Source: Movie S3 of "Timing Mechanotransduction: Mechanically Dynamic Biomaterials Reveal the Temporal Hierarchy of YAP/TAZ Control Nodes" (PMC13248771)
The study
The authors make polyacrylamide gels carrying RGD adhesive peptides and disulfide crosslinks. Adding glutathione (1 mM) cuts the crosslinks, so the gel softens while cells stay attached. They follow how adhesions, cytoskeleton, nucleus and the YAP/TAZ regulators respond over time.

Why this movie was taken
It follows microtubules in a single living cell during softening. The cell is a WI38 human fibroblast on a gel of about 12 kPa initial stiffness; in the gel tests, stiffness fell to about 2.5 kPa by 60 min and 1.2 kPa by 2 h. Microtubules are labelled with SPY650-tubulin, shown here in inverted grey (darker means more signal). Nuclei are labelled with Hoechst; the magenta line is presumably the nuclear outline, as in the paper's figures. Single panel. Confocal, 63X oil objective; 20 µm z-stacks of 26 planes, with autofocus before each stack and a 30 s pause after it. Frame interval and total duration are not stated; no clock or scale bar is visible in the frames supplied.

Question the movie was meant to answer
Does microtubule organisation change as the substrate softens under an attached cell, and if so, how and where relative to the nucleus?

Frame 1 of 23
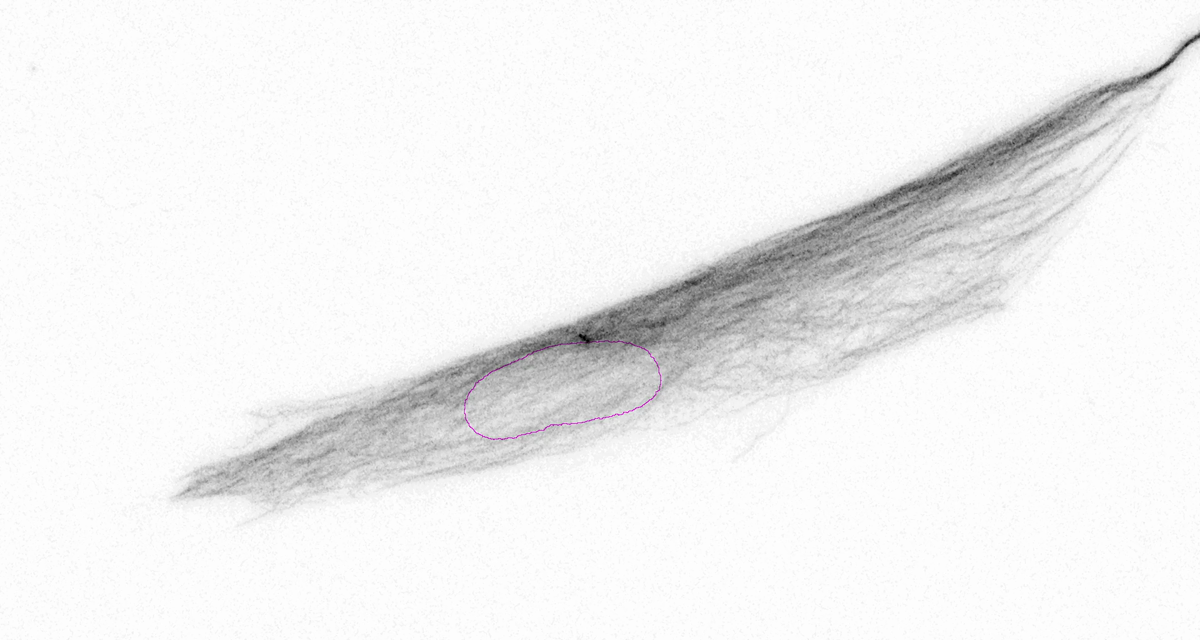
This WI38 fibroblast is stretched along one axis and its microtubules run with it, the polarised state expected of a fibroblast pulling on a fairly stiff, adhesive gel. In such cells, actomyosin contracts against integrin adhesions bound to RGD and holds the cell under tension, while microtubules resist compression, carry cargo and help turn adhesions over. Microtubules also restrain contractility by sequestering the Rho activator GEF-H1. Cutting the disulfide crosslinks should lower the resistance the adhesions pull against; the test is whether the microtubules then reorganise, and whether they do so around the nucleus.

At this first time point, SPY650-tubulin shows dense, nearly parallel microtubules along one long cell edge, converging into a narrow process at one end. On the opposite side they splay into a looser fan, where single filaments curve toward the margin. A short, intense spot touching the nuclear border is probably the centrosome, though the array does not form a simple aster around it. The nucleus is smooth and elongated along the cell axis. Its outline encloses only moderate signal, with faint filaments that probably pass above or below it, and no dense microtubule cage surrounds it. The frame cannot show whether glutathione is already present, so I take this as the starting reference.

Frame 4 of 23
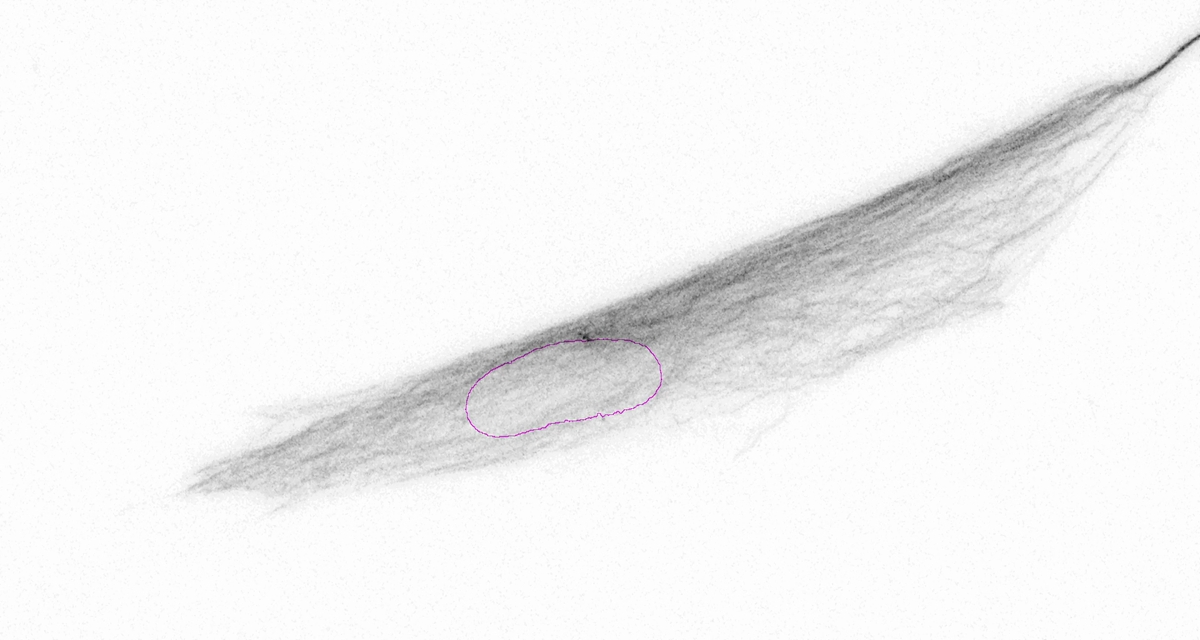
The fibroblast keeps its polarised, stretched form. Whatever softening has occurred so far has not collapsed the array or drawn it in around the nucleus. The nucleus keeps its position, length and smooth outline, and the microtubules over or under it remain faint and aligned with the cell axis.

Within the fan, single microtubules change course and spacing from frame to frame, as expected from dynamic instability and from sliding and bending by motors and actomyosin. At the end nearer the nucleus, the densest microtubules now stop slightly short of their earlier tip. This may be an early, small retraction as adhesions there bear less tension, but ordinary turnover of microtubule ends would look similar.

Tubulin signal falls along the dense edge and at the presumed centrosome, which now appears as a few weaker dots. Because the loss is widespread while filament alignment persists, bleaching or a small focus change is at least as likely as depolymerisation.

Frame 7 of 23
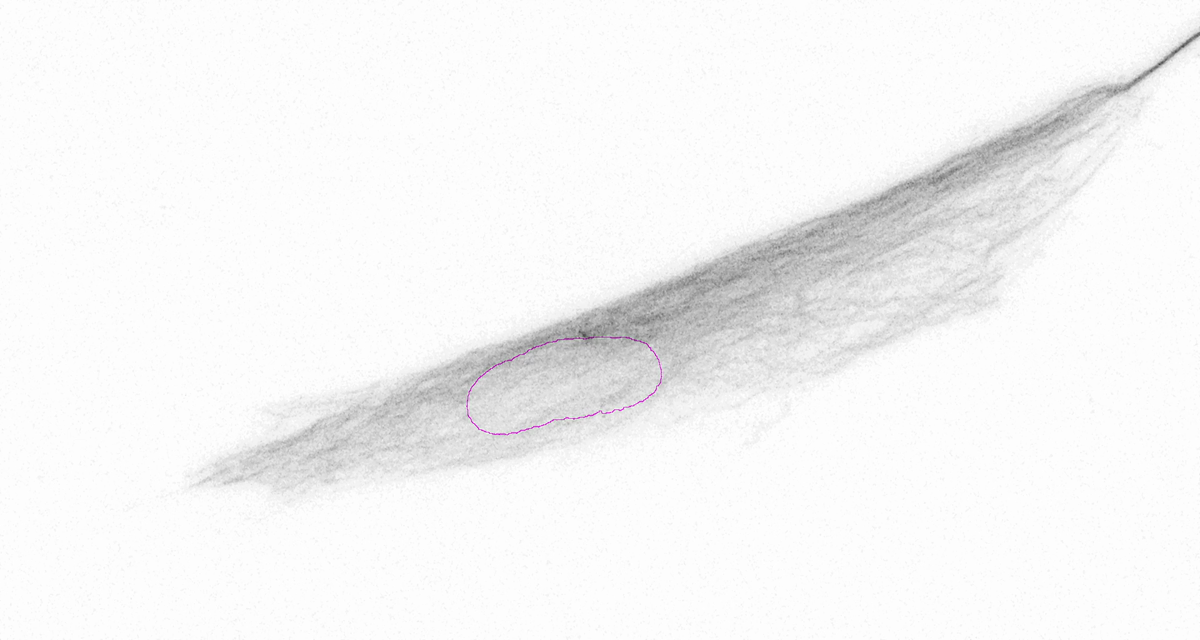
The fibroblast still holds its polarised shape, but it is slowly drawing in at both ends of its long axis. The tip beyond the nucleus keeps retreating at about the same slow pace as before, still under one per cent of the cell's length over these frames, so the early retraction is continuing. The outermost filaments there fade.

At the far end, the narrow process was gently curved at the start and now pulls straight, so it is probably coming under more tension as the cell body shortens against a far anchorage. It meets the body at a sharper angle, and a low hump begins to form in the dense edge there. Elsewhere the dense array stays parallel along the long edge, and the fan reaches nearly the same projecting corner, probably an adhesion that keeps its grip. Within the fan, microtubules keep shifting, bending and changing spacing, as ongoing turnover and motor forces would produce.

The nucleus keeps its shape and position, with the presumed centrosome still against it and no perinuclear accumulation. Tubulin signal drops steadily across the whole cell while filaments persist, favouring bleaching over selective depolymerisation.

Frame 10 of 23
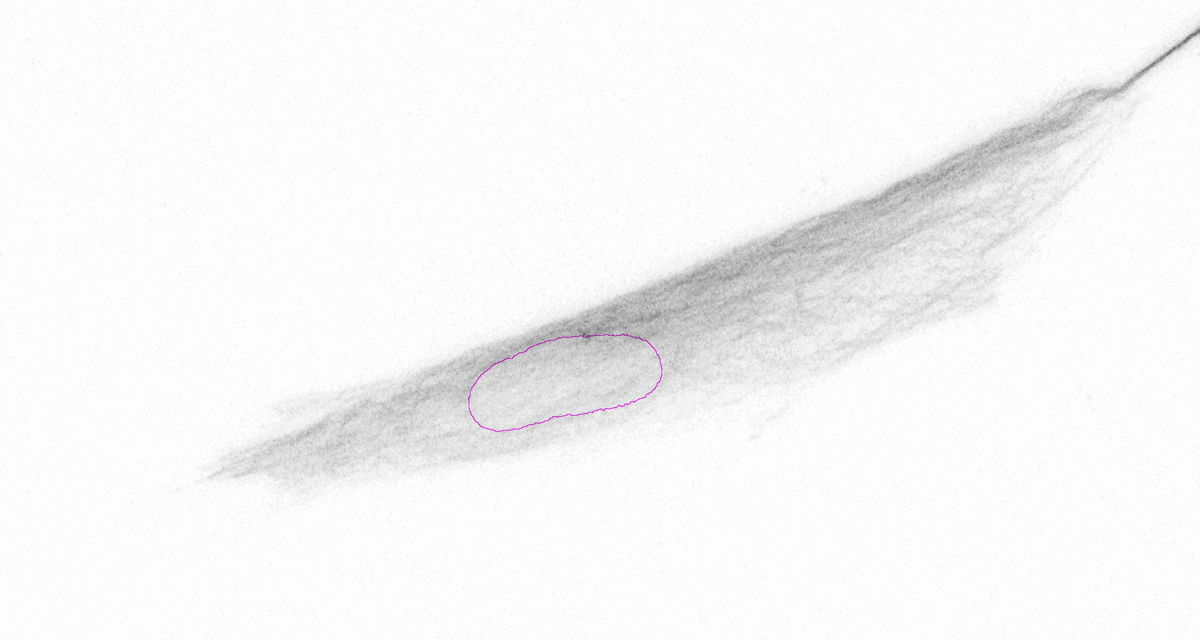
The fibroblast is probably beginning to lose tension along the dense edge of its body, though it stays polarised. Where this edge approaches the narrow process, the microtubule bundle, at first only gently bent, becomes wavy, with the small hump before the junction building over successive frames. Microtubules are stiff rods, so they buckle when the cell around them shortens or the tension holding it straight falls. Softer anchorage could cause this, but local motor forces or membrane movement could too.

At the opposite end, the tapered tip keeps drawing in, now somewhat faster than before. Adhesions there may be slipping, or the gel beneath them yielding to contraction. The process itself stays straight, and the fan's projecting corner largely holds, so release is partial and local.

The nucleus barely changes, its projected area falling by only about two per cent, and microtubules do not gather around it. The presumed centrosome remains at its border but is fainter, in line with the general signal loss.

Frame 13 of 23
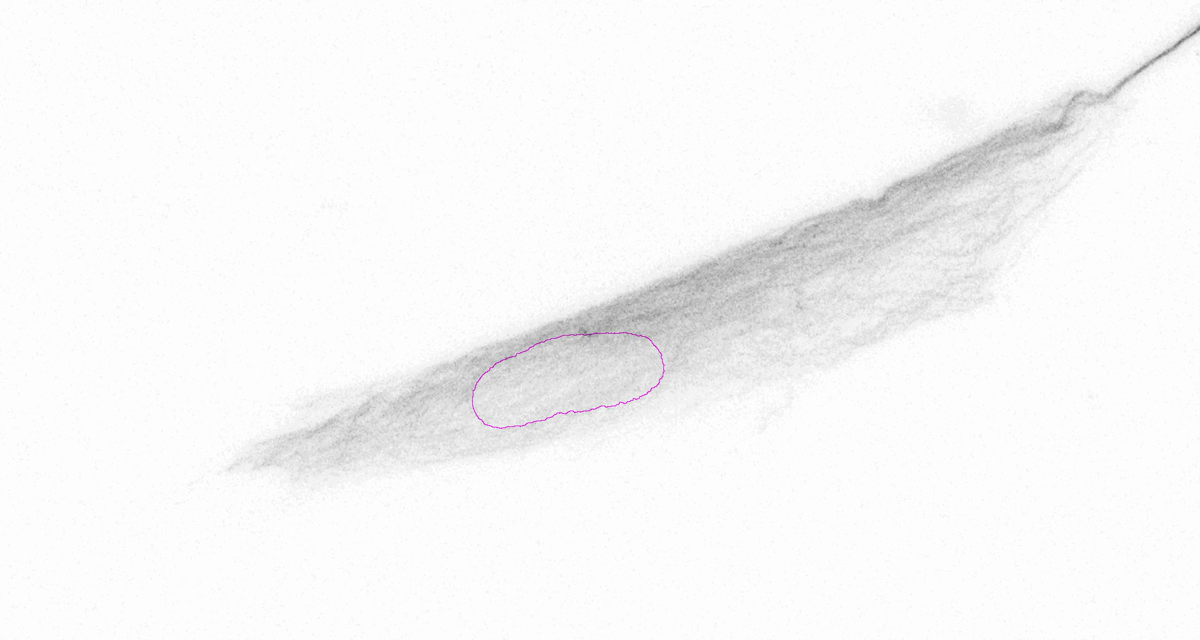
The fibroblast is shortening along its long axis, and its microtubules are buckling rather than disassembling. The hump near the narrow process sharpens into an S-shaped kink over successive frames, and a second notch deepens partway along the dense edge. Two progressive buckles on one bundle strengthen the case for falling tension over a purely local disturbance. In other cells, compressed microtubules bend at short wavelengths because the surrounding cytoskeleton supports them sideways. Actomyosin probably shortens this edge faster than its microtubules can depolymerise or slide, although contraction of the cortex could itself dent the margin.

The tapered end beyond the nucleus draws in further, while the fan's corner holds and the process stays nearly straight. Adhesions or the gel are therefore probably yielding unevenly, mainly at the two ends of the long axis.

The nucleus shifts only marginally away from the retracting tip and keeps its elongated shape. Buckling stays at the distant edge, with no perinuclear gathering of microtubules.

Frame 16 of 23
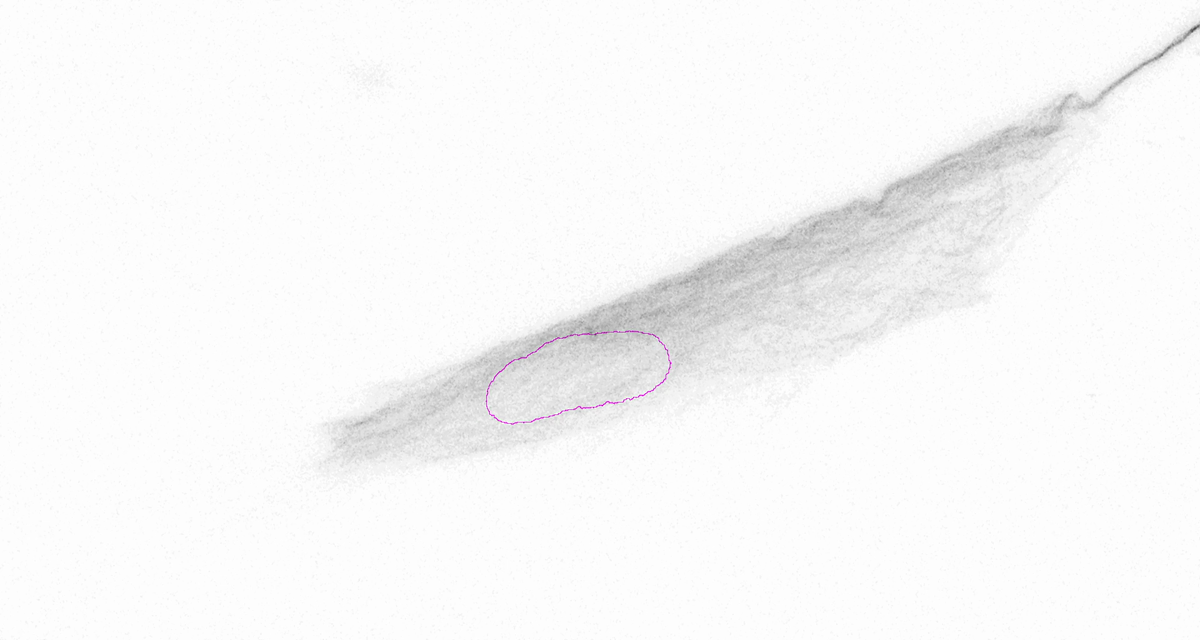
The fibroblast is now losing its hold at the end nearer the nucleus, and retraction speeds up. The tapered tip hardly moves at first, then draws in by larger steps and ends blunt and frayed. This suggests that adhesions there are failing under actomyosin pull, rather than the gel simply yielding. Ordinary tail detachment in a migrating fibroblast would look similar. Microtubules in the shortening end stay aligned and reach the new margin, so they are probably carried inward or trimmed at their tips.

At the far end, the S-shaped kink tightens and shifts toward the cell body while the process stays straight. The cell is therefore shortening from both ends, with the process still anchored and under pull. The fan's corner largely holds, though its filaments look wavier.

The nucleus moves slightly away from the retracting tip and shortens by about four per cent, mainly from its tip-facing side, while its projected area falls by about eight per cent. The change grows at every frame, so it is real, and reduced axial tension is a likely cause. Microtubules still form no perinuclear cage.

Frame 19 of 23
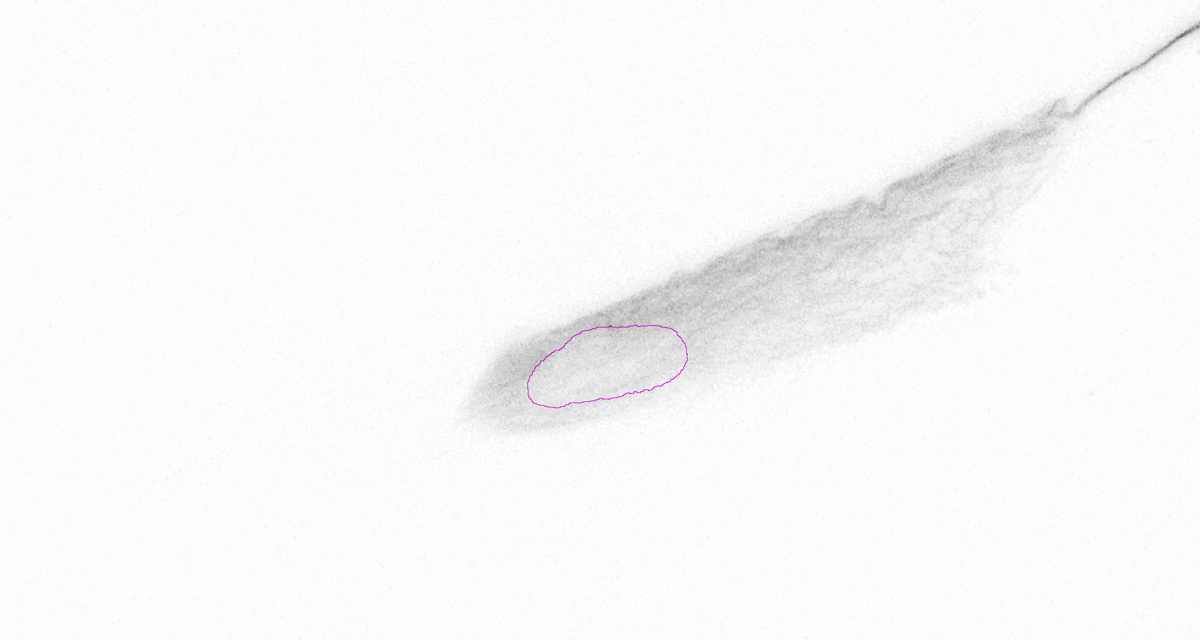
The fibroblast's rear, beyond the nucleus, has let go and is recoiling. The end retracts at a fairly even pace and then jumps inward in the last step, leaving a short, blunt cap less than half its earlier length beyond the nucleus. Adhesions there have probably failed as actomyosin pulls against softened gel, although normal tail release remains possible.

Tubulin signal now condenses around the rear of the nucleus, the first perinuclear gathering in this movie. The retreating cytoplasm is probably packing microtubules into a shorter, thicker volume; new assembly is not needed to explain it.

The nucleus is pushed or drawn forward and shortens by over a tenth, mostly from its rear. Its outline also narrows, so the nucleus may be growing taller as tension and flattening relax, though height is not shown.

Ahead of it, the notch deepens and the dense edge ripples along more of its length, as expected when shortening spreads. The process stays straight, still anchored.

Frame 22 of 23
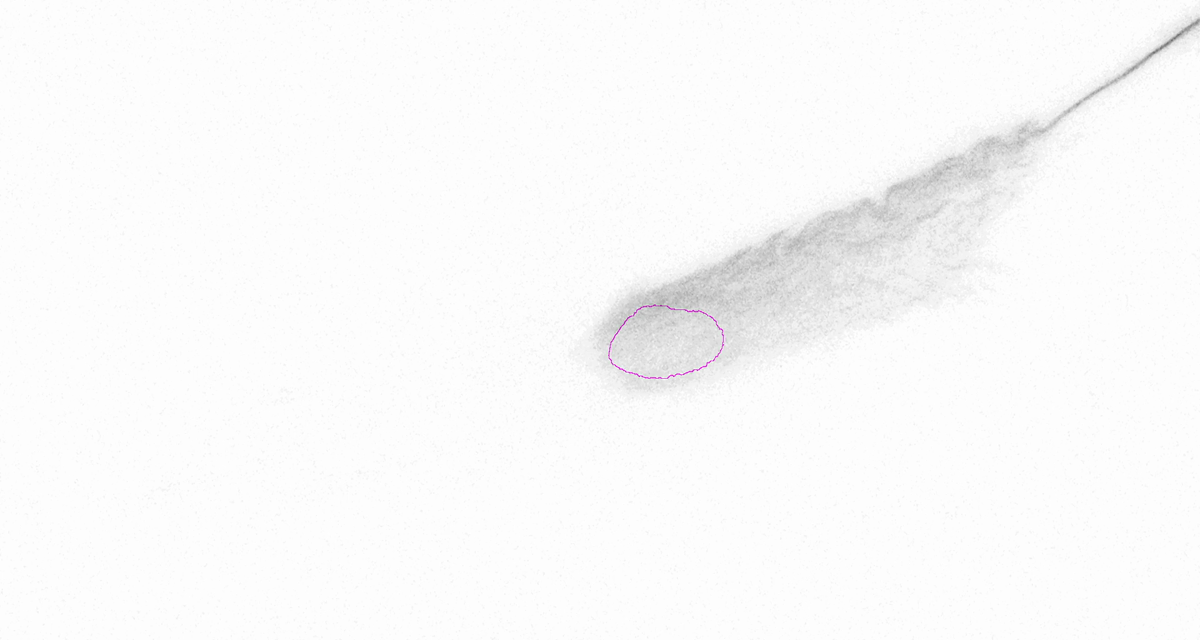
The fibroblast's rear keeps recoiling, quickly at first and then more slowly, as expected when a cell freed from its rear adhesions spends its stored tension against viscous drag and remaining attachments. The rear margin now lies almost against the nucleus. The notch and the fan's corner barely move, so shortening is concentrated in the rear half.

The nucleus loses over a quarter of its length in this interval and becomes a blunt oval, its rear advancing about twice as far as its front. Its width hardly changes, so projected area falls; it is probably growing taller as stretching and flattening relax, though tilt or volume loss could contribute.

The tubulin condensed directly behind the nucleus thins again, so that packing was brief. The densest signal remains along the dense-edge side and rear corner of the nucleus, while signal over the nucleus rises slightly despite bleaching, as expected if the cell thickens there. No complete cage forms. Ahead of it, the dense edge develops more short ripples, extending buckling toward the nucleus. The far kink largely unfolds as its junction shifts toward the cell body, while the straight process evidently still bears tension.

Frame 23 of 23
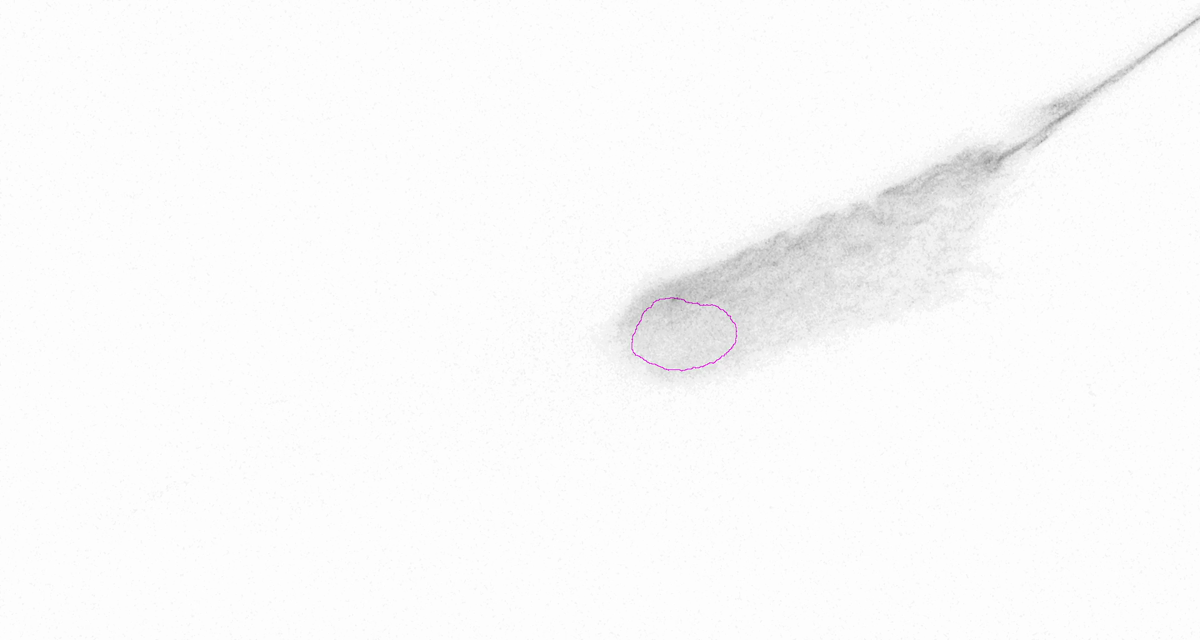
The fibroblast is now shortening from both ends. The rear recoil continues, while the far end draws in sharply: the junction with the process moves toward the cell body and the stretch beyond the notch loses about a quarter of its length. The notch and the fan's corner move much less, so the middle probably stays anchored.

The process remains straight, still under pull, but in this single step it loses roughly 40% of its tubulin signal away from the base, after holding steady for many frames. The cell body does not dim to match, so general bleaching cannot explain it. Near the base the process frays and a patch of tubulin lies alongside it. Microtubules have perhaps slid back out of the process and splayed sideways, or the process has been stretched thinner; a local focus change is possible.

The nucleus shortens by nearly another tenth, its rear still advancing faster than its front. A faint dark spot at its dense-edge border may be the centrosome.

For this cell, microtubules respond late and mostly passively: they buckle along the edge, then pack beside the nucleus as the cell contracts, without forming a closed cage. Softening is the likely cause, but with no clock or unsoftened control here, spontaneous rear release cannot be excluded.

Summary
A spread fibroblast balances actomyosin contraction against integrin adhesions, with microtubules aligned along the resulting tension. There is no clock, so times are frame numbers. In frames 1–7 this cell stays polarised while its rear tip slowly draws in and the far process, gently curved at first, pulls straight. By frames 10–13 the microtubules along the dense edge buckle into a kink and a notch while the rear draws in faster, so the cell is probably shortening faster than they can slide or disassemble. The nucleus begins to shrink in outline over the same frames. From frame 16 the rear retracts faster still, and by 19 it has recoiled to a blunt cap, probably because adhesions fail. By frame 23 the cell body is less than half its original length, and the nucleus has been carried forward and rounded up. The process stays straight from frame 7, so it is probably anchored and under pull, but it abruptly loses roughly 40% of its tubulin signal in the last frame. The earlier loss of signal, shared across the cell, looks more like bleaching than disassembly. Softening probably drives the sequence, but spontaneous rear release would look similar.

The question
Partly answered. Microtubule organisation does change. Long, parallel microtubules persist through frame 7, buckle far from the nucleus by frames 10–13, and show short ripples along much of the dense edge by 19–23. Next to the nucleus, tubulin condenses behind it only when the rear recoils (frame 19), and thins there again by 22. The densest signal then lies at the dense-edge side and rear corner of the nucleus, never as a closed cage. The order suggests that microtubules are bent and packed by contraction rather than reorganising first. The movie cannot tie these changes to gel stiffness: there is no clock, glutathione timing or unsoftened control, and this is one cell. In the paper's actin movie another cell also pulls in while its nuclear outline shrinks by over half, so the collapse is not unique to this cell, but that movie is not an unsoftened control either. Bleaching prevents judging polymer loss.

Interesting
1. The nuclear outline loses about half its length and some width, more than halving its projected area (frames 13–23). The nucleus may be growing taller: flattened nuclei in other cells round up when the cell boundary retracts (PMC8730821). It may also tilt or lose volume. The area loss is fairly certain, the cause is not. The existing Hoechst z-stacks could give height and volume.

2. A notch in the dense edge, clear from about frame 11, barely moves through frame 23 while both ends draw in. It may mark a persistent adhesion or a local contractile site. I am confident of its position, not of its cause. Imaging paxillin, actin and myosin, with bead tracking in the gel, would distinguish these.

3. The presumed centrosome stays at the dense-edge border of the nucleus, and most nuclear shortening occurs behind it. Centrosome–nucleus coupling through LINC complexes could hold that side while the rear is compressed. Confidence is low, because the spot is faint, especially after frame 16. A centrin marker with SUN or nesprin disruption would test this.

